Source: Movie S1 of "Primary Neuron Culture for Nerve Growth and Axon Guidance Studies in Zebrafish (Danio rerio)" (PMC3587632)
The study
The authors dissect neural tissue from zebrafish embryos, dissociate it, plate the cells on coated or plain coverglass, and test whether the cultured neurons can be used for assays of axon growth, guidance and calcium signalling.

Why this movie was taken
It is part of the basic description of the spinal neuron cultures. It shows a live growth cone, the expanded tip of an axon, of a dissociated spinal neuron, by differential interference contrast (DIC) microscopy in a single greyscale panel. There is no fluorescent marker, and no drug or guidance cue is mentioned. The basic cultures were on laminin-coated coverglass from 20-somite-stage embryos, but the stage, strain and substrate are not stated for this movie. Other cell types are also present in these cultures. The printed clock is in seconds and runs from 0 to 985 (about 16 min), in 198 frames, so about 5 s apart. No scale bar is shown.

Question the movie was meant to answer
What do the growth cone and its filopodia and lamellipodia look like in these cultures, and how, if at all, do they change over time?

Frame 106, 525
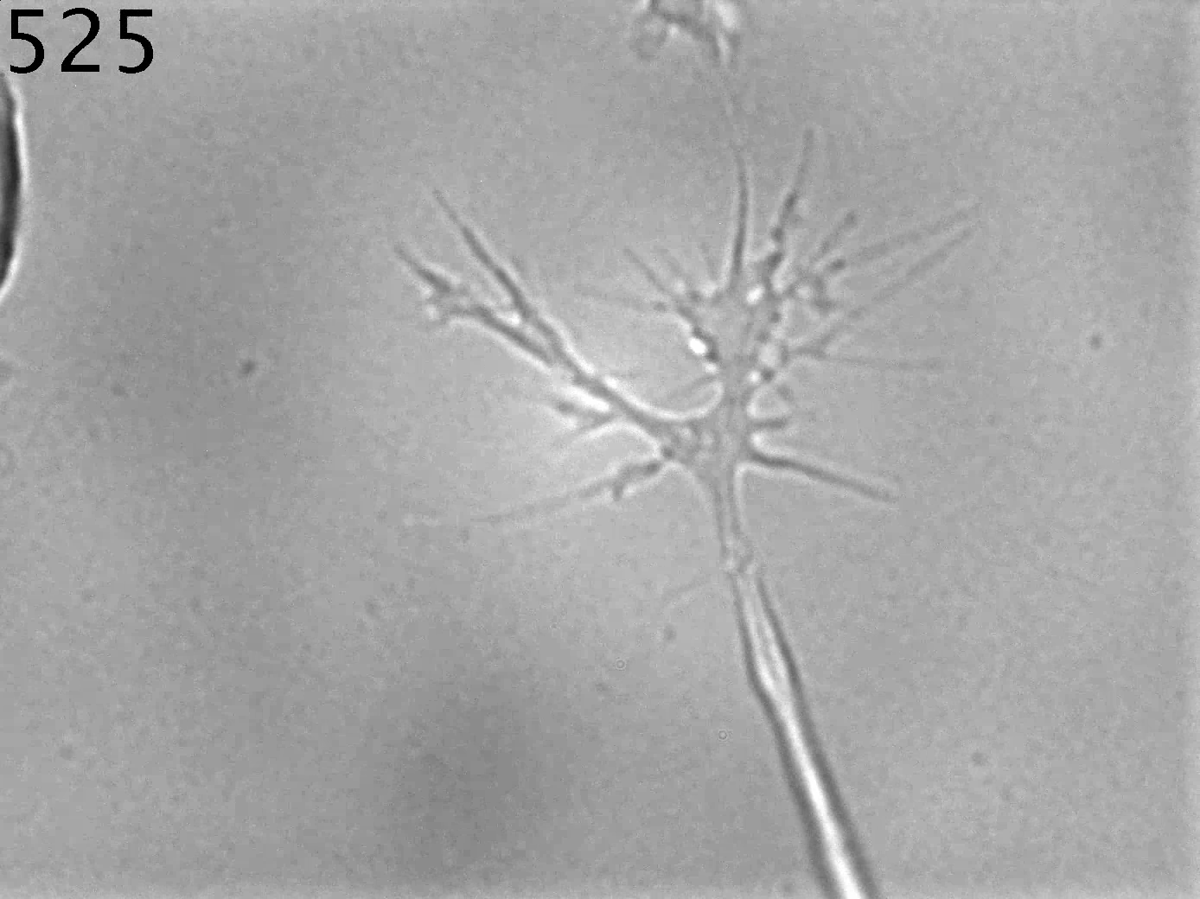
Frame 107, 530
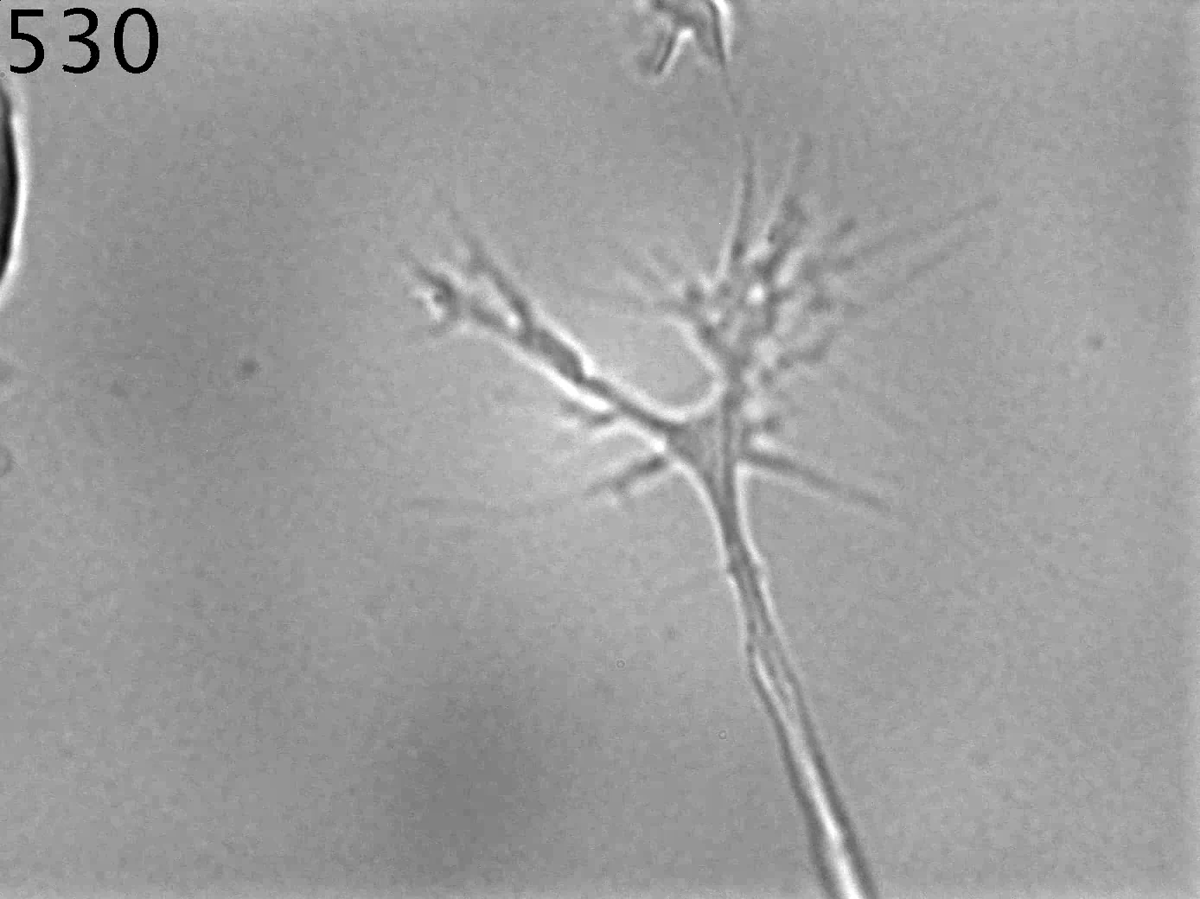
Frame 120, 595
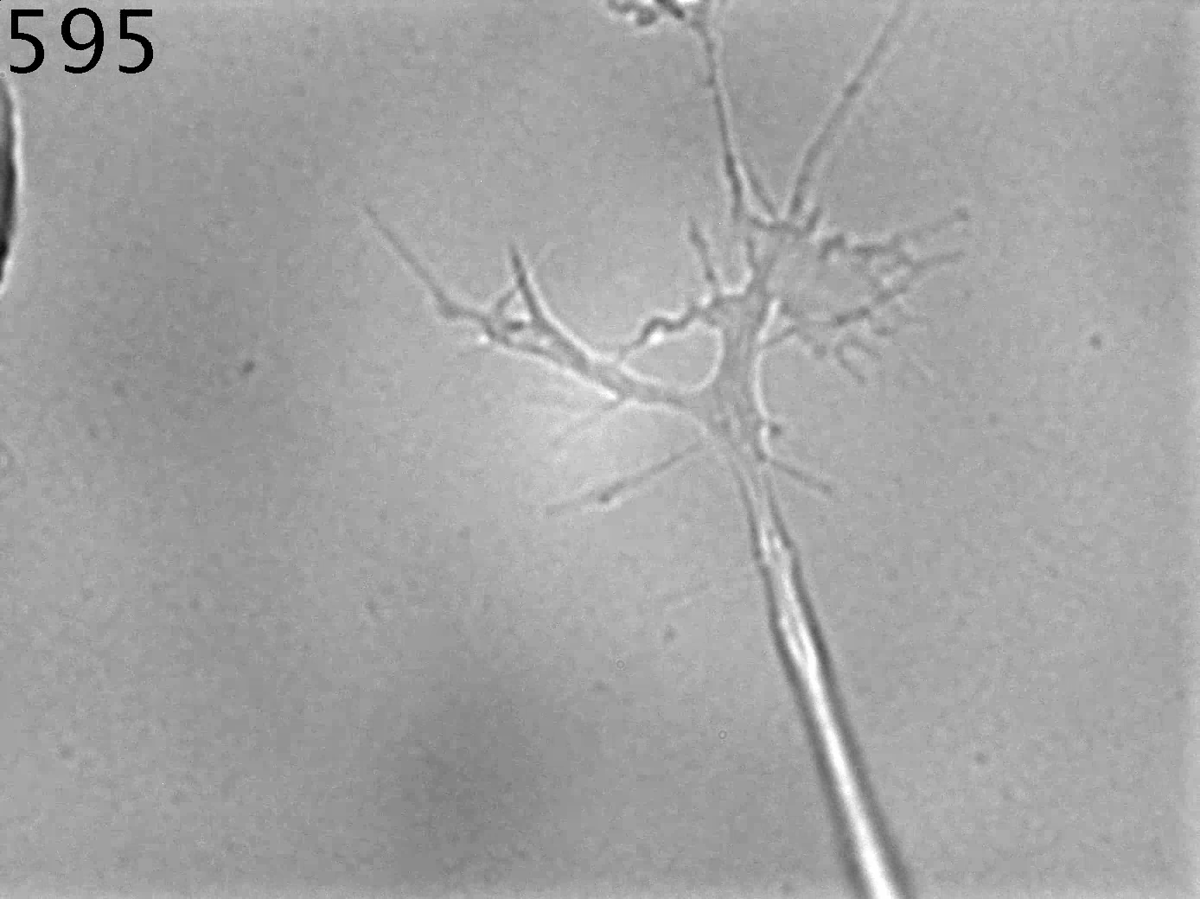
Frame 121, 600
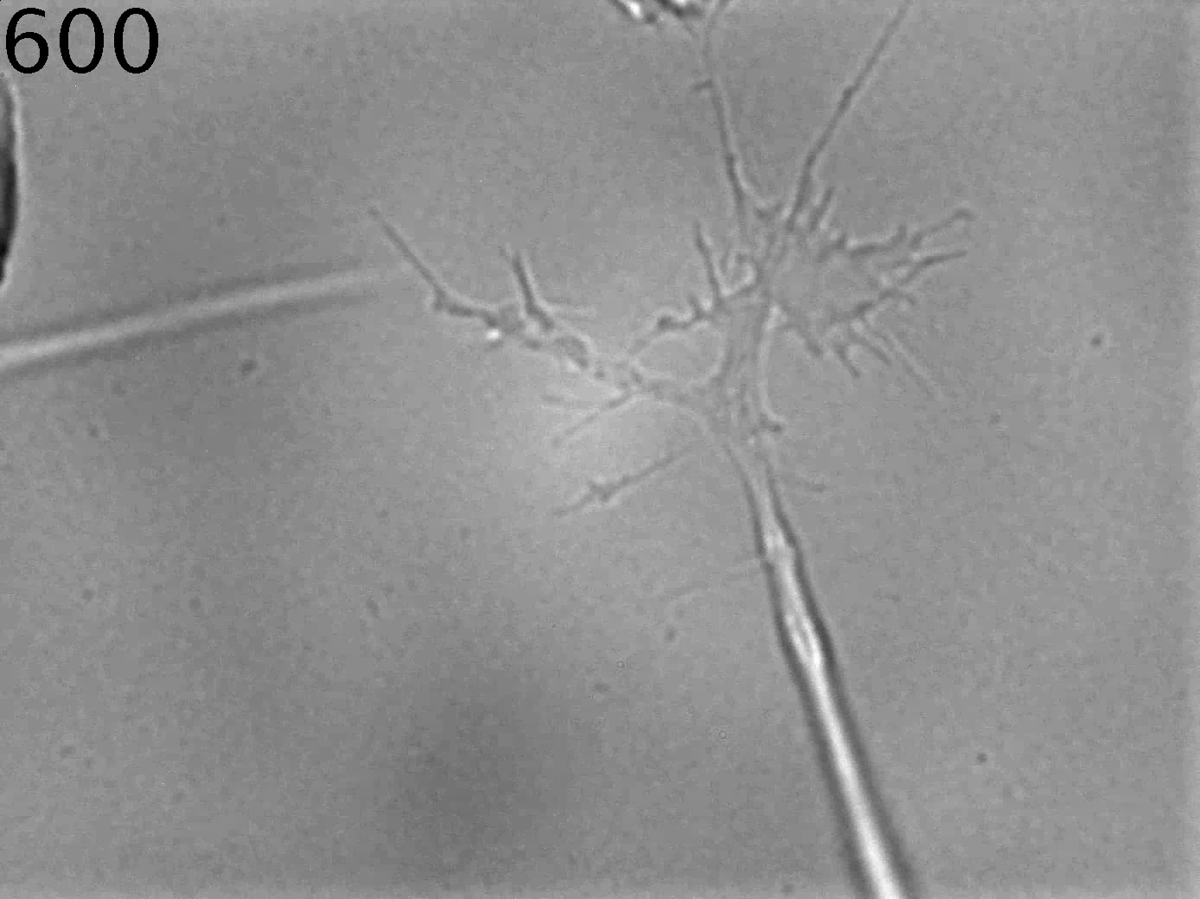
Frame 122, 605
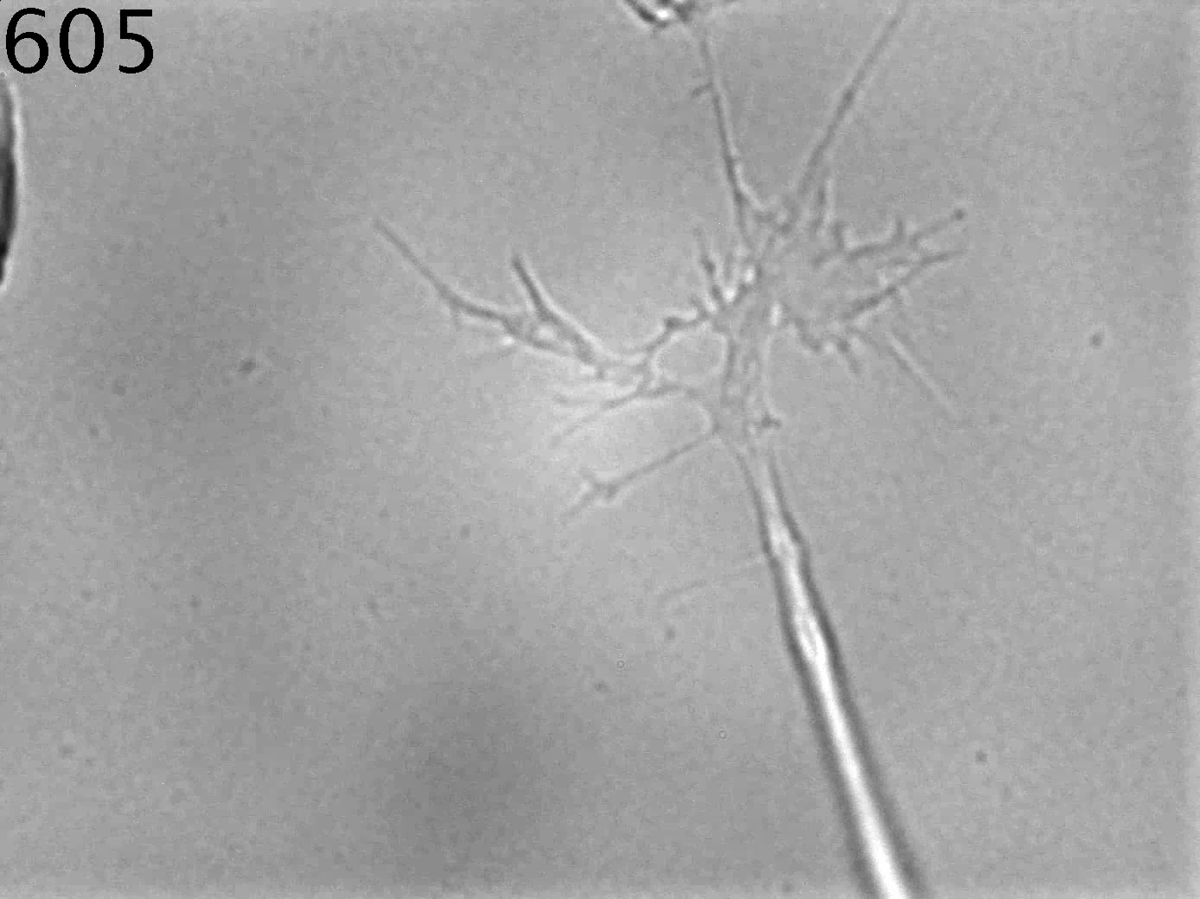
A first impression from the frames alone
A single contacting filopodium thickens and the cone's main trunk later forms along it. Seen: a thin filopodium reaches the object by 505, becomes a thicker beaded strand by 590-635, broadens into a Y-shaped web at the object's end by 730-785, kinks around 845, and by 880-945 lies within a granular trunk joined with the neighbouring spike. Other filopodia of similar length vanish within tens of seconds to a few minutes. Established: in some pioneer neurons, a filopodium touching a suitable cell can dilate and become the new axon route. Inference: selective stabilisation and filling by contact could be happening here without an added cue. The forward lobe formed before contact, so contact cannot explain its start.

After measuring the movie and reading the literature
Touching strand lasts, then joins growth cone trunk
In one growth cone in a dish, a thin feeler touches a nearby object and a strand in that place ends up in the cone's new main trunk, but whether the strand thickened early cannot be told, and a neighbouring feeler with no visible contact when first seen seems to end up in the trunk too.

What cannot be shown comes first. This is one contact, in one cone, in one unlabelled movie. Whose membrane the strand is, whether microtubules fill it, and whether contact caused anything cannot be tested here.

What is seen: at clock 485-505 a thin filopodium from the forward lobe meets a lumpy object at the top edge. A strand then joins cone and object, with one lapse in visibility. Its object end is Y-shaped by about 665-730, it kinks around 820-845, and by 955-985 the trunk occupies its place.

Early thickening is undecided. The spacing of the bands flanking the strand stays at 17-23 pixels to 870, with 0 of 18 frames above 23 at 625-870; it then exceeds 23 in 7 of 9 frames. But broadening the strand's own early profiles by computation shows that this measure misses thickening below about 7-13 pixels. Contrast does rise after 565, and the strand looks bolder by eye at 625-645, which favours some thickening. Against that, its sign flips, and it is undetectable at frame 113, while the neighbouring spike stays dark in 12 of 12 frames; a local change of height would do this. A sideways jump around 530-540 means that the first filopodium and the later strand may not be the same.

Selectivity is weakened. Of five long processes followed, two end in the trunk: the contacting strand and a neighbouring spike that was free-ended at 505-565. The neighbour leaves the frame later, may have touched something unseen, and its identity is not certain throughout. Two thin filaments lasted about 275 and 350 s without thickening. The left branch thickened without visible contact and was withdrawn.

The best account is ordinary: a filopodium sticks to another cell, a tether is held, the lobe keeps advancing as before, and tether, neighbour and perhaps the other cell's membrane gather together. Adhesion, tension and fusion are inferred.

The paper reports only dynamic protrusion and retraction. Fig. 1C seems by eye to be a mirrored still of about 510-525, cropped so that the object is missing. Movie S2 cannot test the event. The nearest paper opened is a review describing filopodial contact that draws a whole growth cone to a laminin bead in culture, and guidepost contacts in grasshopper; the originals were not available. Left as new are the preparation and an unproved suggestion of late gathering with a neighbour.

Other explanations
1. Contrast change from local height/focus rather than filling. For: sign flips and a null at frame 113 while the neighbour stays dark in 12 of 12 frames. Against: contrast magnitude about doubles after 565, and thickening below about 13 px would not move the bands; late trunk is wider in 7 of 9 frames. About 0.5 as the main source of the apparent 565-870 thickening; low for the late trunk.
2. True early thickening below the sensitivity of the band measure. For: a check by eye, a check contrast, a check. Against: sign flips. About 0.4-0.5; undecided.
3. General forward advance, with the strand merely in the path. For: lobe precedes contact; neighbour joins too. About 0.4; it can hold together with 1 or 2.
4. Strand partly or wholly the other cell's, replacing the first filopodium at 530-565. For: lateral jump, undetectable frame 113, Y-shaped end, thin edges near the object at 850-900. Against: first contact comes from the cone and the base stays on the lobe. About 0.2 wholly; about 0.4 that the late trunk includes its membrane.
5. Overlap in projection, not joining. Not separable without labels; about 0.2.

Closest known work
NEAREST OPENED: PMC6563653 (review, passages read). It describes Kuhn et al. 1998: in culture, filopodia of a chick sensory neuron make a stable contact with a laminin bead, which then attracts the whole growth cone; and O'Connor et al. 1990: grasshopper Ti1 turning begun by filopodial contacts with guidepost cells. Same: contact by a filopodium, then the cone advances. Differs: known targets, turning, many cases; here one unidentified object and a lobe already heading there. LEFT AS NEW: only the species and preparation, plus the unproved suggestion that the trunk forms by gathering of the strand with a neighbouring spike.
PMC6570055 (O'Connor 1990) and PMC2289145 (Sabry 1991): tried, not available; filopodial dilation in them is background, not checked here.
PMC4485311 (opened): cites Sabry 1991 and Tanaka 1995, peripheral microtubules predict outgrowth direction; no such label here.
PMC8714070 (opened): branches from growth cone splitting collapse within hours more often (HR 5.0); here one arm of a split cone is lost, over minutes, no contact measured there.
PMC11888602 (opened): C. elegans axons adhere to an intermediate target through UNC-6/UNC-40; in vivo, known cue.
PMC10628440 (opened): guidepost review.
PMC4728134 (abstract only): most R7 filopodia are fast and stochastic.

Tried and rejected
Threshold-extent width: saturates at 25 px and tracks contrast. My own earlier claim that there is 'no widening for 6 min': withdrawn, because the band measure misses broadening below about 7-13 px. Large early swelling (about 13 px or more) at 565-870: not supported (0 of 18 frames above 23 px at 625-870). Duplicate frames or steady drift as the cause: not supported. First kymograph of the thin left filament used wrong coordinates, repeated in a check. Uniqueness of the contacting filopodium: rejected (2 of 5 processes end in the trunk).

